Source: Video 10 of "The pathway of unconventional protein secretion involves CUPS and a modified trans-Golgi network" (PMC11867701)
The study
The authors starve budding yeast of carbon and nitrogen in 2% potassium acetate, which triggers release of cytoplasmic proteins that lack a signal sequence, and use genetics, secretion assays and live imaging to ask which Golgi-related membranes and proteins take part.

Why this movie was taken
It follows two trans-Golgi network (TGN) proteins in living starved cells. Cells express Drs2-3xCherry (magenta), a transmembrane lipid flippase of the TGN, and GFP-Tlg2 (green), a membrane-fusion t-SNARE used as a marker of the early TGN; overlap of the two colours looks white. Single 3D view by super-resolution confocal live imaging microscopy (SCLIM), reconstructed from optical sections 100 nm apart and deconvolved. Cells were starved for about 2 h. Frames are 10 s apart, played at 20× speed; about 24 distinct time points, so roughly 4 min. One grid unit is 0.54 µm. No clock or cell outline is shown. The caption calls this another region of the sample in "Video 6"; the markers and grid fit Video 9 instead, so the sample details are taken from there.

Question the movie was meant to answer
In starved cells, how are the Drs2 and Tlg2 signals arranged relative to each other, and how does each change over time?

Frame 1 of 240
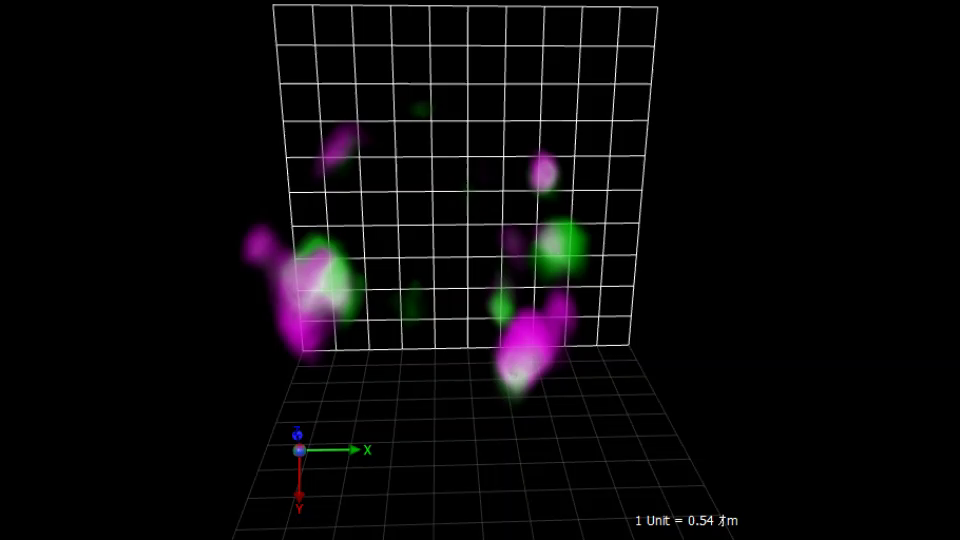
The trans-Golgi network (TGN) of these starved yeast is a set of separate membrane compartments, many carrying both marker proteins but in different proportions and partly in different zones. Tlg2 is a t-SNARE that lets incoming vesicles, including those from endosomes, fuse with the early TGN. Drs2 flips phosphatidylserine and phosphatidylethanolamine to the cytosolic leaflet, which helps form transport carriers. In growing yeast, Golgi cisternae are mostly unstacked and mature individually, so a cisterna gains and loses resident proteins within minutes. After about 2 h in potassium acetate, cells release signal-sequence-lacking proteins, and the movie asks whether Tlg2 and Drs2 still share and exchange membranes then.

At this first time point, the two largest Drs2-rich structures, each roughly 1 µm or more long, overlap with Tlg2 on only one side or at one end. A rounder Tlg2-rich body shows the reverse, with Drs2 confined to part of it. Smaller neighbours carry mostly one protein, such as a Tlg2 spot beside a large Drs2 structure. These could be zones within one membrane, or distinct compartments touching; a single time point cannot separate these, nor show which protein arrived first. Without outlines, I cannot assign the structures to one cell.

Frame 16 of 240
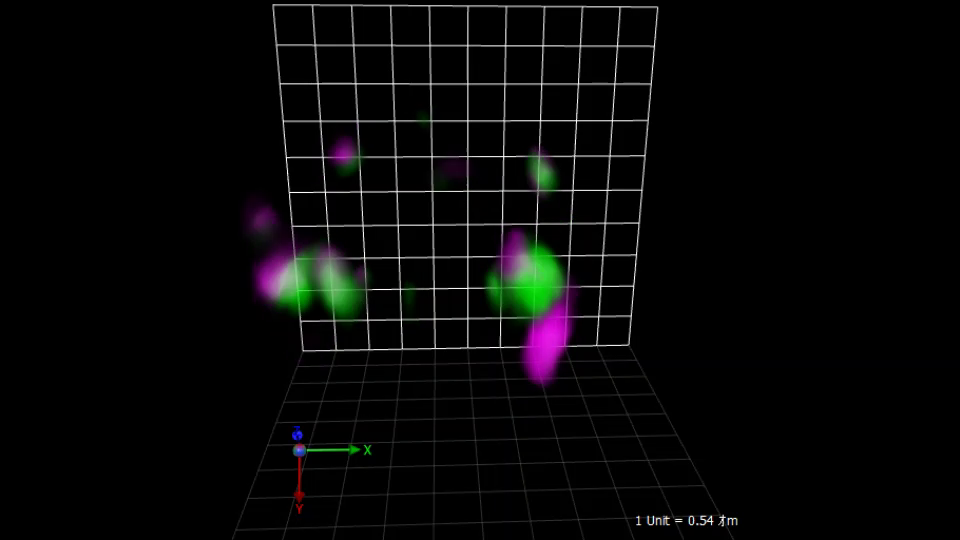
The TGN membranes rearrange substantially in a single 10-s step, and the Drs2 in view falls by nearly half while Tlg2 falls only about 10%. The large Drs2-rich structure loses the Tlg2 overlap at its end and becomes a slimmer, almost purely Drs2 body. The rounder Tlg2-rich body now lies against it, while a stronger Drs2 patch flanks its other side. In the other large cluster, the extended Drs2-rich lobe is gone, leaving two Tlg2 bodies, each with Drs2 overlapping part of it. Drs2-bearing membrane has probably dispersed as carriers or moved out of the imaged depth; such a one-sided loss in 10 s fits departing membrane better than bleaching.

The isolated small compartment switches from mostly Drs2 to mostly Tlg2, because its Drs2 drops by about two thirds while its Tlg2 changes little. That is opposite to the simple expectation that an early-TGN marker gives way to a later one, though a different compartment may have moved into its place.

Compartments moving, turning, touching or separating could explain much of this; membrane fusion, splitting or protein transfer are also possible. With 10 s between samples, contact does not prove exchange.

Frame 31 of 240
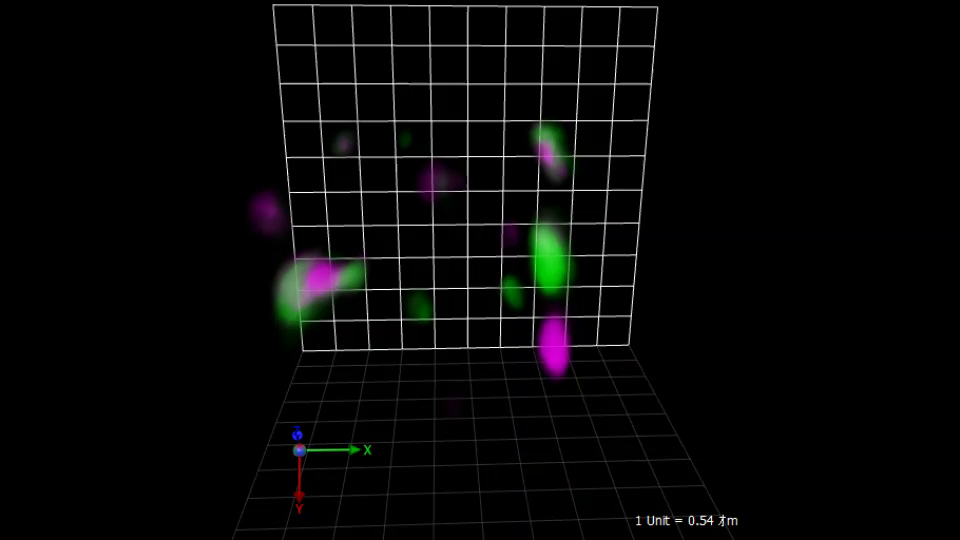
The large Tlg2 and Drs2 bodies that were in contact now come apart within one 10-s step, and each keeps its own marker. A gap opens between an almost pure Tlg2 body and a compact Drs2 body. This favours two TGN compartments that had been touching over zones of one membrane, although a thin connecting tubule could go undetected. The Tlg2 body also loses the Drs2 patch on its flank, leaving only a faint Drs2 spot nearby. That patch may have detached, moved or dispersed as carriers.

Elsewhere the two proteins come together. The isolated small compartment lengthens and now has a distinct Drs2 zone bordered by Tlg2. Its Drs2 more than doubles, but its Tlg2 also rises, so arrival of another membrane, or the compartment turning, explains this better than Drs2 simply replacing Tlg2. In the other large cluster, Drs2 now concentrates between two Tlg2 lobes, probably by rearrangement. Starved TGN membranes therefore remain dynamic, without one shared order of Tlg2 and Drs2 so far.

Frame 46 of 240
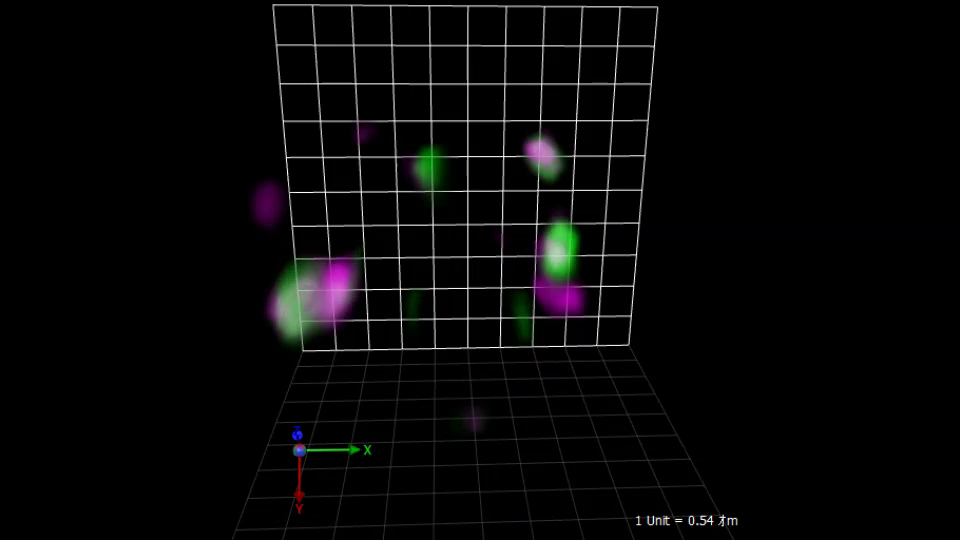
The Tlg2 and Drs2 bodies that had separated meet again within one 10-s step, so these starved TGN membranes can apparently touch, part and touch again. The Drs2 body now lies broad and flattened against the end of the Tlg2 body and is dimmer, while the Tlg2 body gains a strong zone of overlap and a thin Drs2 fringe. The Drs2 lost by one is about as much as the other gains, so Drs2 may have passed between them through fusion or a connecting tubule. However, the faint Drs2 spot nearby has almost gone and could have joined the Tlg2 body, or separate membranes may simply overlap in this view.

The isolated small compartment becomes compact, with the two proteins now largely coinciding, which suggests that its zones were regions of one membrane or closely packed membranes. In the other large cluster, Drs2 occupies the side where a small Tlg2 lobe had been. Conversely, a Tlg2 body appears where a weak, mostly Drs2 structure was; a newcomer is as plausible as conversion, so the order remains unsettled.

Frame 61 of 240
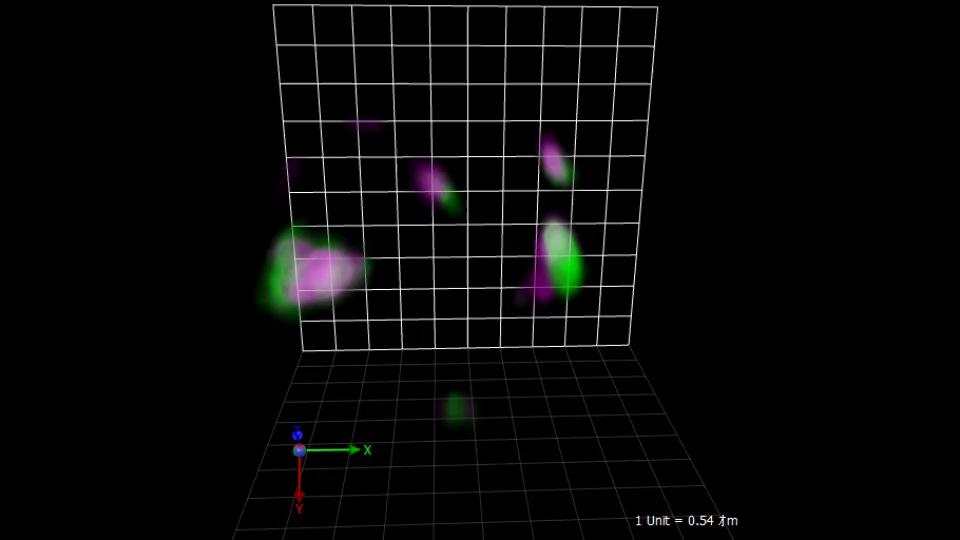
The two proteins come to overlap much more in the largest cluster of this starved TGN. One 10-s step ago, a Drs2 lobe sat beside a Tlg2-rich lobe. Now a compact body carries both through its middle, with Tlg2 left mainly along its outer rim. Fusion or mixing of the membranes would do this, but so would one compartment sliding in front of the other. A nearby Drs2-only body has almost disappeared and may have joined the cluster.

The Tlg2 body that had newly appeared is now mostly Drs2, with Tlg2 at one tip. This is the first change here in the order expected for maturation, though an arriving Drs2 compartment remains possible.

The isolated compartment again shows Drs2 and Tlg2 ends, so its near-coincidence was temporary. The Drs2 body that had met the end of the large Tlg2 body now lies thin and dim along its side, while overlap shifts to the Tlg2 body's far end. Its Drs2 may have been transferred or dispersed, but contact alone has not merged the two.

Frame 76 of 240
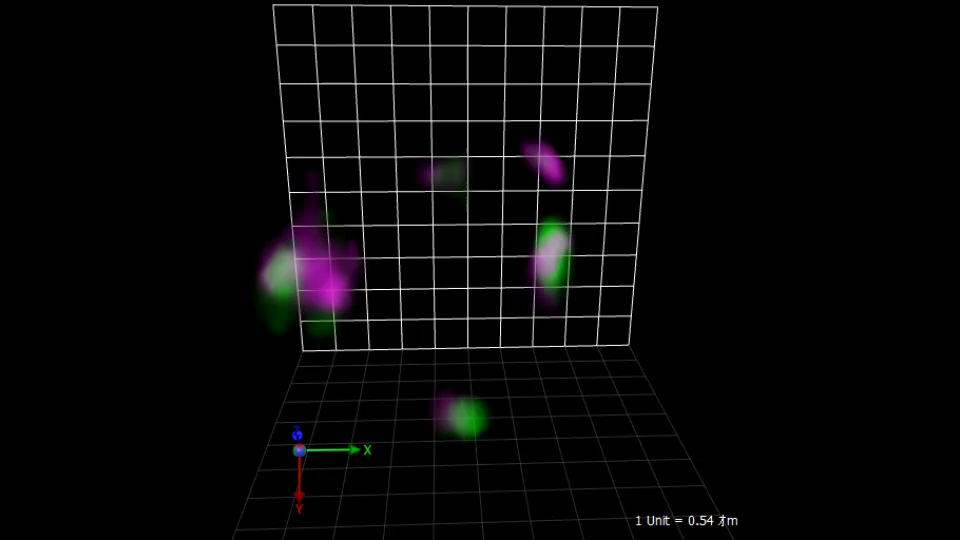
The TGN of these starved cells separates again where it had looked most mixed. Within one 10-s step, the largest cluster changes from broad overlap to an irregular, mostly Drs2 mass beside a body carrying both proteins, with dimmer Tlg2 lobes at their edges. Stable mixing by fusion is now less likely than membranes that were overlapping and have since moved apart, although sorting within a shared membrane remains possible. A faint Drs2 extension could be a tubule or a nearby compartment.

The isolated compartment, the neighbour of the large Tlg2 body, loses most of its Tlg2 while its Drs2 holds steady, and becomes nearly pure Drs2. That is expected if Tlg2 leaves during maturation; turning could also hide the Tlg2 end. In the large Tlg2 body, overlap now lies centrally, while the Drs2 strip alongside has mostly gone, so it may have joined that body or moved across it.

The small two-ended compartment between the clusters dims in both markers. A separate faint Tlg2 spot strengthens and gains a Drs2 flank, perhaps through membrane arrival.

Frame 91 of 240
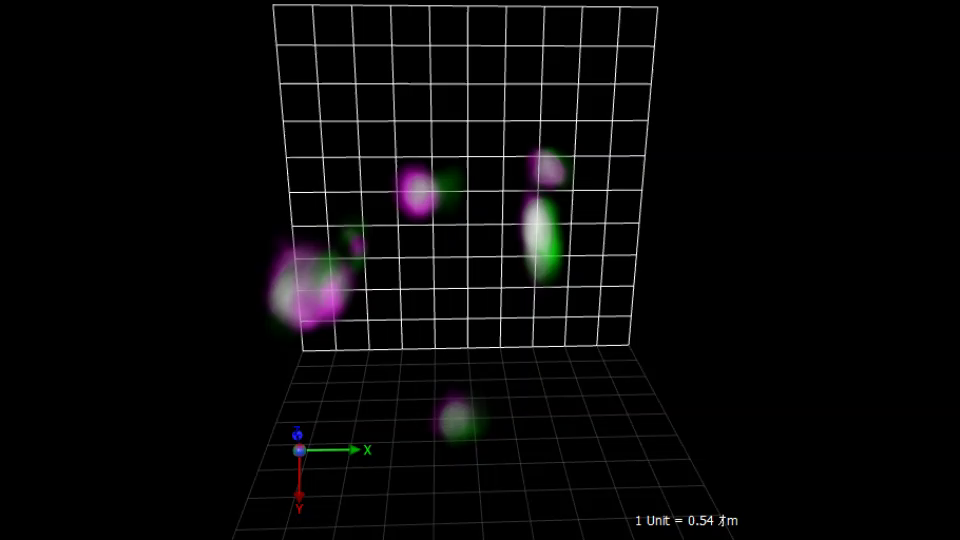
The TGN compartments of these starved cells now carry the two proteins together more widely, so separation at one moment does not commit a membrane to one marker. The compartment that had become nearly pure Drs2 shows Tlg2 through much of its body again. This weakens the earlier maturation reading: Tlg2 was probably hidden by orientation, or Tlg2-bearing membrane has arrived.

The largest cluster draws back into a rounded body with broad overlap and a Drs2-rich edge, while a small fragment carrying both markers lies just apart and may have split from it. The dim compartment between the clusters gains strong Drs2, with Tlg2 in its centre and faint Tlg2 alongside. Because both signals strengthen, membrane arrival or fusion explains this better than simple replacement of Tlg2.

The large Tlg2 body now has overlap along one flank. Drs2 lies toward the same side in several compartments, but any shared channel offset is probably below 0.1 µm here, enough to add a thin fringe and too little to create the separate bodies.

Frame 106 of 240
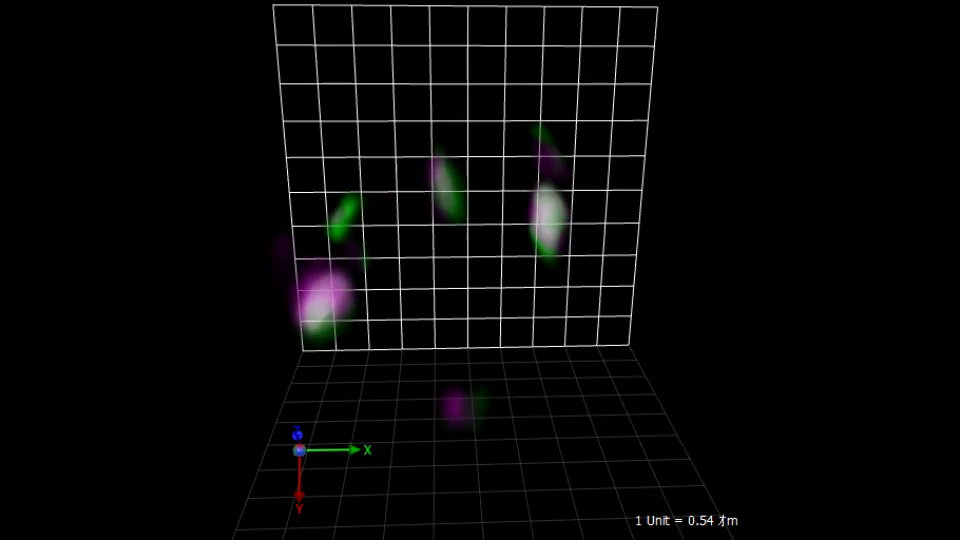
Every compartment followed here dims in Drs2 during this single 10-s step, and Tlg2 dims too, but unevenly, so no common Tlg2-to-Drs2 order emerges. The shared direction suggests that part of the fall comes from membranes shifting out of the imaged depth. The large Tlg2 body now carries Drs2 through most of its area, leaving Tlg2 alone mainly at one tip. It reaches that mix by losing about a third of its Tlg2, without gaining Drs2. Its neighbour fades to a faint Drs2 strand with a Tlg2 tip, and because the large body gains nothing, that neighbour more probably dispersed or moved behind than fused with it.

The compartment between the clusters loses most of its strong Drs2 and becomes a slim, mostly shared body with a Tlg2 edge; Drs2-bearing membrane probably left, or another compartment took its place. The separate spot that had gained Drs2 does the reverse, losing its overlap to leave dim Drs2 beside fainter Tlg2, as maturation would predict.

The largest cluster contracts, while an almost pure Tlg2 rod appears beside it, perhaps split off or newly arrived. A channel offset alone cannot explain that rod, so some separation of the two proteins is real.

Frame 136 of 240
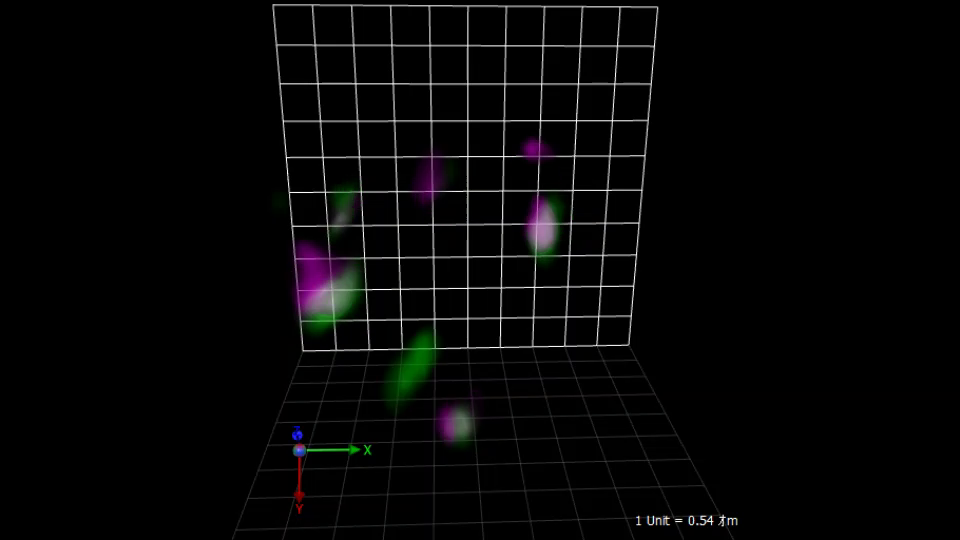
Two compartments of this starved TGN now lose Tlg2 before Drs2, the order expected for maturation, over two 10-s steps. The compartment between the clusters goes from shared, to mostly Drs2 with a faint Tlg2 edge, to dim Drs2 almost alone. The large Tlg2 body's neighbour loses its last Tlg2 tip and persists as a small, pure Drs2 spot. Turning or replacement could still mimic either sequence.

The large Tlg2 body first shows its zones apart, a Drs2 core with Tlg2 at both ends, and then overlaps broadly again as it dims, so one membrane or tight cluster can apparently sort and remix within 20 s.

A new, almost pure Tlg2 body about 1 µm long appears in the last step, where there had been only a trace. It may be a young early-TGN compartment, though arrival from elsewhere is as likely at this speed.

The separate spot instead regains Tlg2 overlap. The Tlg2 rod beside the largest cluster shrinks, then shows faint overlap and a Drs2 edge. The cluster itself sorts into a Drs2 lobe, shared band and Tlg2 rim.

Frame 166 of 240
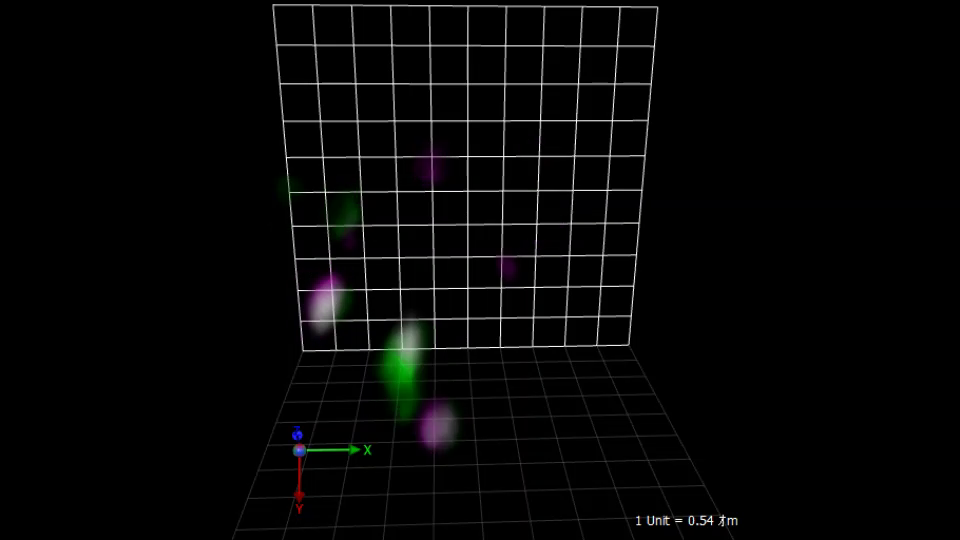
The newly seen early-TGN body shows Tlg2 before Drs2. It stays almost purely Tlg2 and broadens for one 10-s step, then in the next gains a strong shared zone at one end while most of the rest remains Tlg2 alone. Drs2 may be recruited during maturation, but Tlg2 nearly triples in the same step, so arrival or overlap of a membrane carrying both is equally plausible. The separate mixed spot had come up against it, yet the Drs2 appears at the far end, giving no sign of transfer by that contact.

The large Tlg2 body completes the opposite half of the order. Its Drs2 share had climbed from about one seventh to one half; now it loses nearly all its Tlg2 first, then nearly disappears, leaving only a faint Drs2 spot nearby. The compartment between the clusters also keeps no Tlg2, and its Drs2 flickers up slightly before fading. Together these fit late maturation and dispersal into carriers, although neighbours fading together may instead be leaving the imaged volume. Bleaching is unlikely, since other compartments stay bright.

The rod near the largest cluster loses its Drs2 again, and two Tlg2 spots lie there, so its gain was brief. The cluster shrinks to a compact body, first Drs2-rich, then mostly shared.

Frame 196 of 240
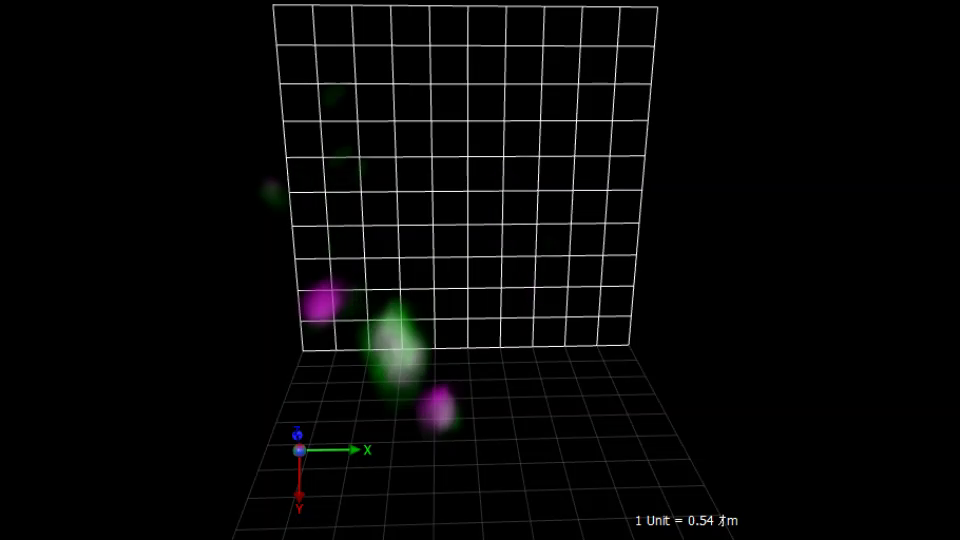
The early-TGN body continues the Tlg2-before-Drs2 order: Drs2, present only at one end before, more than triples within one 10-s step and spreads through most of the body, leaving Tlg2 alone as a small cap and thin edges. This fits Drs2 being recruited to, or delivered into, a maturing membrane. A separate Drs2-bearing membrane fusing with it or overlapping it would look similar. Handover is not complete: in the next step Drs2 drops by about a quarter and Tlg2 rises, forming a broader rim around the shared centre, so some of it may be sorting back out or turning into view.

The compact body left from the largest cluster looks like a later stage. It first keeps Tlg2 on one side, then becomes almost purely, and more strongly, Drs2. Tlg2 loss alongside Drs2 gain fits maturation, though earlier apparent losses reversed. The mixed spot beside the early-TGN body keeps both proteins, with a sharper Drs2 side, so these compartments change independently. The faint Drs2 compartments farther away disappear, perhaps by dispersing into carriers or leaving the volume.

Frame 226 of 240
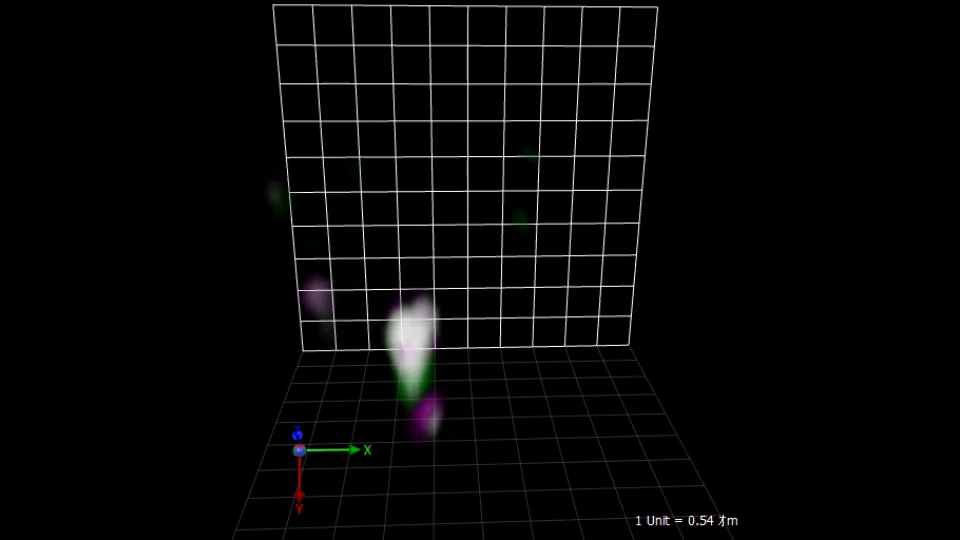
The early-TGN body regains an even mix of the two proteins, now in its fullest overlap. Over 20 s Drs2 rises until it nearly matches Tlg2, first as a brighter core inside a Tlg2 rim, then through almost the whole body. Tlg2 alone remains mainly at one tip, so the broader rim that suggested Tlg2 was sorting back out was temporary. This extends the Tlg2-before-Drs2 order, but Tlg2 has not left, so the movie shows Drs2 gain without a completed handover in this body. In the last step both signals rise together, Drs2 by about four fifths and Tlg2 by half, and the body ends with two lobes, so another membrane carrying both proteins may well have joined or overlapped it.

The compact remnant of the largest cluster regains some Tlg2 on one side, then dims to a weak mixture. That undercuts my reading of it as a late stage losing Tlg2.

The mixed spot stretches into a mostly Drs2 rod, then becomes compact again against the early-TGN body's tip. Because that tip stays Tlg2-rich, this contact is an unlikely source of the added Drs2.

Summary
The TGN of these starved yeast is a set of separate, mobile membranes carrying Tlg2, Drs2 or both. Tlg2 supports fusion of incoming vesicles, and Drs2's lipid flipping helps form departing carriers, so changing proportions probably reflect arrival, maturation and departure. The movie holds 16 time points 10 s apart, covering 150 s. At the start, large compartments overlapped only partly, and within 10 s nearly half the Drs2 in view was gone. At 20 s, touching Tlg2 and Drs2 bodies had separated, and at 30 s they met again without merging fully. Until about 70 s, compartments gained and lost overlap in both directions.

The large Tlg2 body, almost purely Tlg2 at 20 s, was about half Drs2 by 70–90 s, lost nearly all its Tlg2 by 100 s and nearly vanished by 110 s. A new Tlg2 body appeared at 90 s, gained Drs2 at one end by 110 s, and overlapped almost fully at 150 s. Most other compartments had by then faded or disappeared, through dispersal, fusion or leaving the volume.

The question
The movie answers this partly. The arrangement is clear: the two proteins share many compartments but often occupy partly separate zones or neighbouring bodies (frames 1, 46 and 136). A small channel offset could exaggerate some edges but cannot explain nearly pure bodies.

The order is less certain. Tlg2 precedes Drs2 in the late body (frames 136, 166, 196 and 226), although Tlg2 remains at the end. The earlier large Tlg2 body goes further, from Tlg2 through an even mix to Drs2 alone (frames 31, 106, 136 and 166), and its two smaller neighbours also lose Tlg2 before Drs2 (frames 106–166). In growing yeast Tlg2 likewise precedes the TGN protein Sec7 on the same compartment (PMC6703704). But these three faded at similar times, so joint movement out of a depth imaged unequally in the two channels could mimic the order. Other compartments reverse or fluctuate (frames 16, 91 and 226). Ten-second sampling, without cell outlines, cannot reliably separate maturation from fusion, overlap or replacement.

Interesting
1. The late body gains Drs2 over about 40 s while keeping Tlg2 (frames 166–226), with one dip on the way. Starvation may prolong or enlarge the shared stage: in the paper's growth movie (Video 8) the two markers overlap less, and in another starved region (Video 9) overlap also rises with time. I am fairly sure of the overlap but not of the cause, because these are single movies with different display settings. Faster imaging of both conditions, tracking each compartment's total signal, would test it.

2. Tlg2 and Drs2 bodies touch, part and touch again (frames 16–46), and at the second contact one loses about as much Drs2 as the other gains. They may exchange membrane briefly or merely overlap in view. I am moderately sure of the contacts and unsure of exchange. Photoactivating Drs2 in one body and watching for transfer would test it, with electron tomography to seek connecting tubules.

3. The many compartments of frame 1 give way to one bright mixed body and a few weaker ones (frame 226), with about a third of the Drs2 signal and half of the Tlg2 signal left in view. Membranes may have consolidated, dispersed or left the volume. The change is clear, its cause uncertain. Whole-cell counts and total signal over longer times, with outlines and bleaching controls, would distinguish these.

